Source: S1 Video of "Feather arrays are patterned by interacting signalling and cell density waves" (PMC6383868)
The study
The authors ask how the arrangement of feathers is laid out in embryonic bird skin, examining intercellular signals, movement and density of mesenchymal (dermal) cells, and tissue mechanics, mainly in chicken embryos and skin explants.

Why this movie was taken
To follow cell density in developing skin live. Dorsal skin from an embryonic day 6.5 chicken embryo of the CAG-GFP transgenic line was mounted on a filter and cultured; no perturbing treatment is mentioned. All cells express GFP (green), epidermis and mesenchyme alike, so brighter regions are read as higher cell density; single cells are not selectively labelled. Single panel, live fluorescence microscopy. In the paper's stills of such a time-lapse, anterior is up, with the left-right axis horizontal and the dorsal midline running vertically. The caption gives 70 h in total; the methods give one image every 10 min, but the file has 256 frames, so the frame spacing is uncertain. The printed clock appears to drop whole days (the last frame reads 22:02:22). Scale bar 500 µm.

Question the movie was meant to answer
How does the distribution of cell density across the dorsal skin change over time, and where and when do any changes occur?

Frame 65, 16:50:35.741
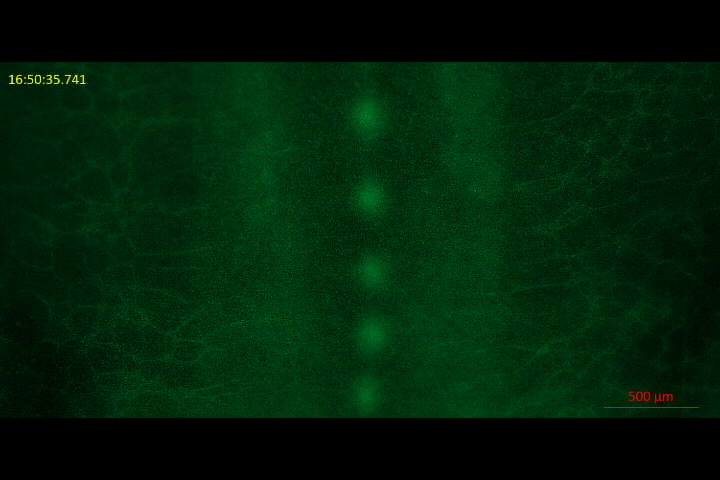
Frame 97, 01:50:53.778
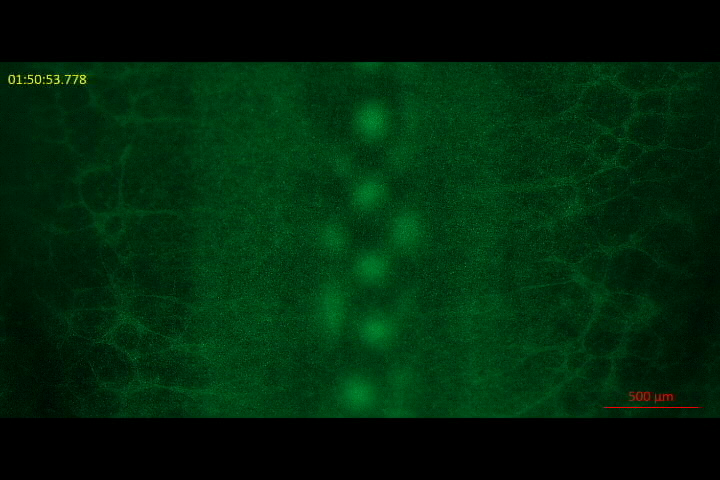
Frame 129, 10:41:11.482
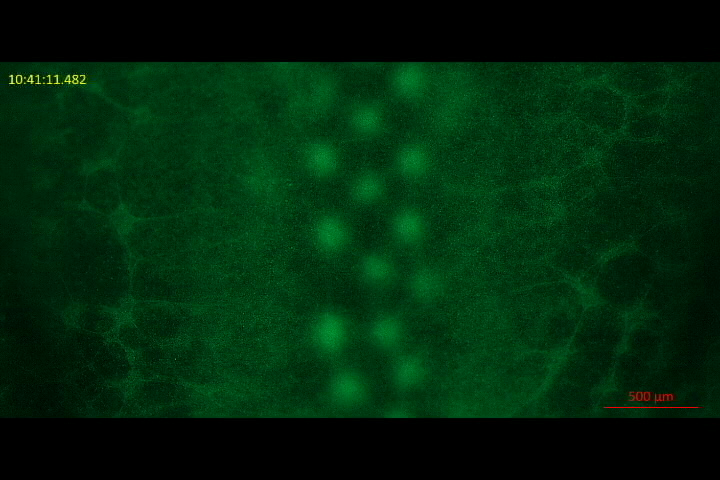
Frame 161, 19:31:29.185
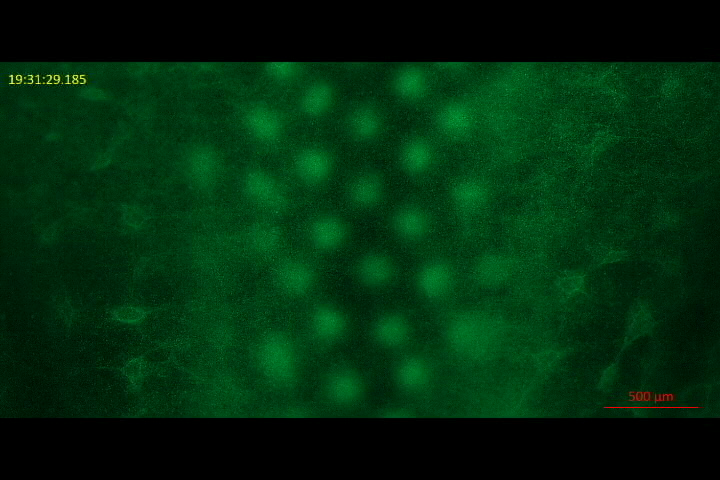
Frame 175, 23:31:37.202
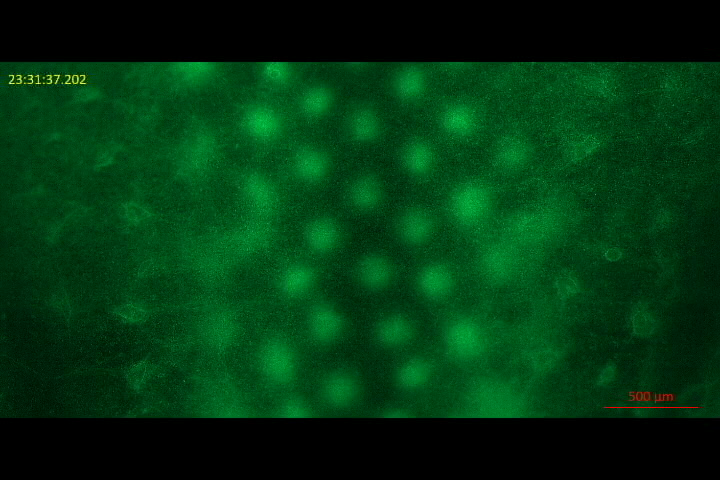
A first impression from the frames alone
A left-right packing defect forms, the midline row zigzags, and a late primordium fills the gap. Seen: on one flank the elongated focus compacts at its posterior end, level with the fourth midline primordium instead of opposite a gap. This leaves a gap of roughly 500 µm in that first row, while the opposite row keeps about 300-350 µm spacing. Over the same hours the fourth and fifth midline primordia move to opposite sides, so the posterior midline row is no longer straight. From about frame 139 a diffuse zone lateral to the large gap condenses, and by frame 161 it is a distinct primordium between the two widely spaced ones. Inference: the skin appears to contain a lattice dislocation that is corrected by moving existing primordia and inserting a late one. That fits local inhibition or cell depletion, which allows a new focus wherever the gap is large enough, better than a fixed row-by-row template. It also suggests the two flanks pattern independently.

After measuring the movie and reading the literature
Some young feather spots shift before settling
In one cultured chick skin, two feather rudiments that began at matching places left and right of the midline slid in opposite directions and two midline rudiments drifted sideways, leaving a lasting packing irregularity that the next rows grew around on schedule rather than a one-sided gap repaired by an extra feather; why they slid is not shown.

The first reader described a one-sided packing fault in cultured chick back skin: a wide gap in one flank row, a midline row that zigzags, and a late feather rudiment (primordium) filling the gap. I tracked the primordia. The cause could not be tested: there is one skin, no perturbation and no single-cell signal.

Much of the raw description holds. The elongated left focus starts at about frame 86 between the third and fourth visible midline primordia, the usual site, and in about 10 hours its peak moves about 150 µm posteriorly, level with the fourth. The gap anterior to it grows from 346 to 504 µm; the fourth and fifth midline primordia end about 128 µm right and 149 µm left. Opposite movements rule out drift.

Three key claims fail. The fault is not one-sided: the right partner starts in the same interval and moves 110 µm anteriorly and 92 µm laterally, leaving a 500 µm gap one position further back. The filling primordium is not late: it appears fourth of eight tracked second-row primordia, frames 127-157, and another nests in the right gap. Nothing is corrected: the third midline primordium keeps about seven neighbours and the shifted left one about five to the end, and such sites are ordinary in control explants.

What remains is shifting of young condensations. Two of nine first-row primordia move over 100 µm along the body axis; others elsewhere move as far in total, so mobility is not special to the fault. Spacing evens out: variability in ten primordia falls from 0.17 to 0.03, then 0.06. Adding an eleventh near the edge weakens this, to about 0.1 later.

Do they move away from crowding? Weakly overall, in 59 of 87 non-independent steps. But crowding predicts neither the posterior slide of the left focus nor the anterior slide of the right one, and shows no relation for the fifth midline primordium. The midline offsets also begin by frames 60-88, before or as the flank foci appear, and another control has a curved midline. I give short-range spacing adjustment about 50%, an older midline bend about 25%. Coupling between flanks is a guess.

The one other movie opened shows no such gap or clear zigzag, in a small field. The paper mentions unstable intermediates and relocating aggregates here without tracking them. A later study reports irregular-to-regular spacing in chicken and tracked shifting primordia in drug-treated quail; a review says chick follicles are not inserted behind the wave, as here. A modest single case of known behaviour.

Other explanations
1. One-sided defect repaired by late insertion (first reader), about 5%. Against: equal right gap, row-2 schedule, persistent 5-7 pair.
2. A pre-existing bend or uneven spacing of the midline row seeds it and flank rows follow, about 25%. For: offsets by f60-88; curved midline in the S1B control; M4's moves are not explained by crowding. Against as whole cause: M3 moves a further 52 µm rightward as L4 becomes level (f95-130), and L4 and R3 started at the usual site.
3. Unequal cell supply or local tissue deformation, shrinkage or edge effects, about 15%. For: the body-axis moves of L4 and R3 are not explained by neighbours in view. Against: opposite moves at the same level while M0-M2 shift little sideways.
4. Optical or focus artefact, about 2%. Against: smooth tracks with rising contrast.
5. Remainder: unknown. A fixed position template is disfavoured for exact sites, but row timing is kept, so a row-by-row wave is not challenged.

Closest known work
Nearest: PMC9584522 (opened): chicken primordia in the first-formed segment 'evolved from irregularly to regularly distributed'; body-axis tracking in quail explants, stable in controls, but after low-dose Latrunculin A more displacement, elliptic shapes and small intercalary structures that sometimes fused. Same: elongated foci that shift, spacing that evens. Left as new: in untreated chicken skin, one case of opposite left-right sliding from the same interval, and the neighbour map.
PMC6383868 (source, opened): names unstable intermediates and relocation; static 5/6/7 counts; individual primordia not tracked.
PMC8580425 (opened): in chickens new follicles are 'not inserted into the pattern behind the wave'; agrees that the supposed insertion is a row-2 element.
PMC11161087 (opened): ectopic buds after gap-junction block, an induced insertion.
PMC6448946, PMC6791559 (opened): Turing plus wave, symmetry breaking; no such tracking in passages read.
PMC10553821, PMC13226717, PMC10692013: search results only, not opened.

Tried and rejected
Late insertion: rejected, onset fourth of 8 row-2 primordia, and RR4 does the same on the right. One-sided gap: rejected. Defect correction: rejected, M2/L4 stay a 7/5 pair, though the M2-L3late link becomes ambiguous after f217 (0.57-0.62). Whole-explant drift or shear: rejected. Pure repulsion as the cause of the body-axis slides: not supported for L4 or R3, and no relation for M4. Two foci with one dying for L4: one unbroken peak, but end gain and loss cannot be separated from movement. Repeat in S2: not found, small field. Threshold gap rule: not testable with two gaps.

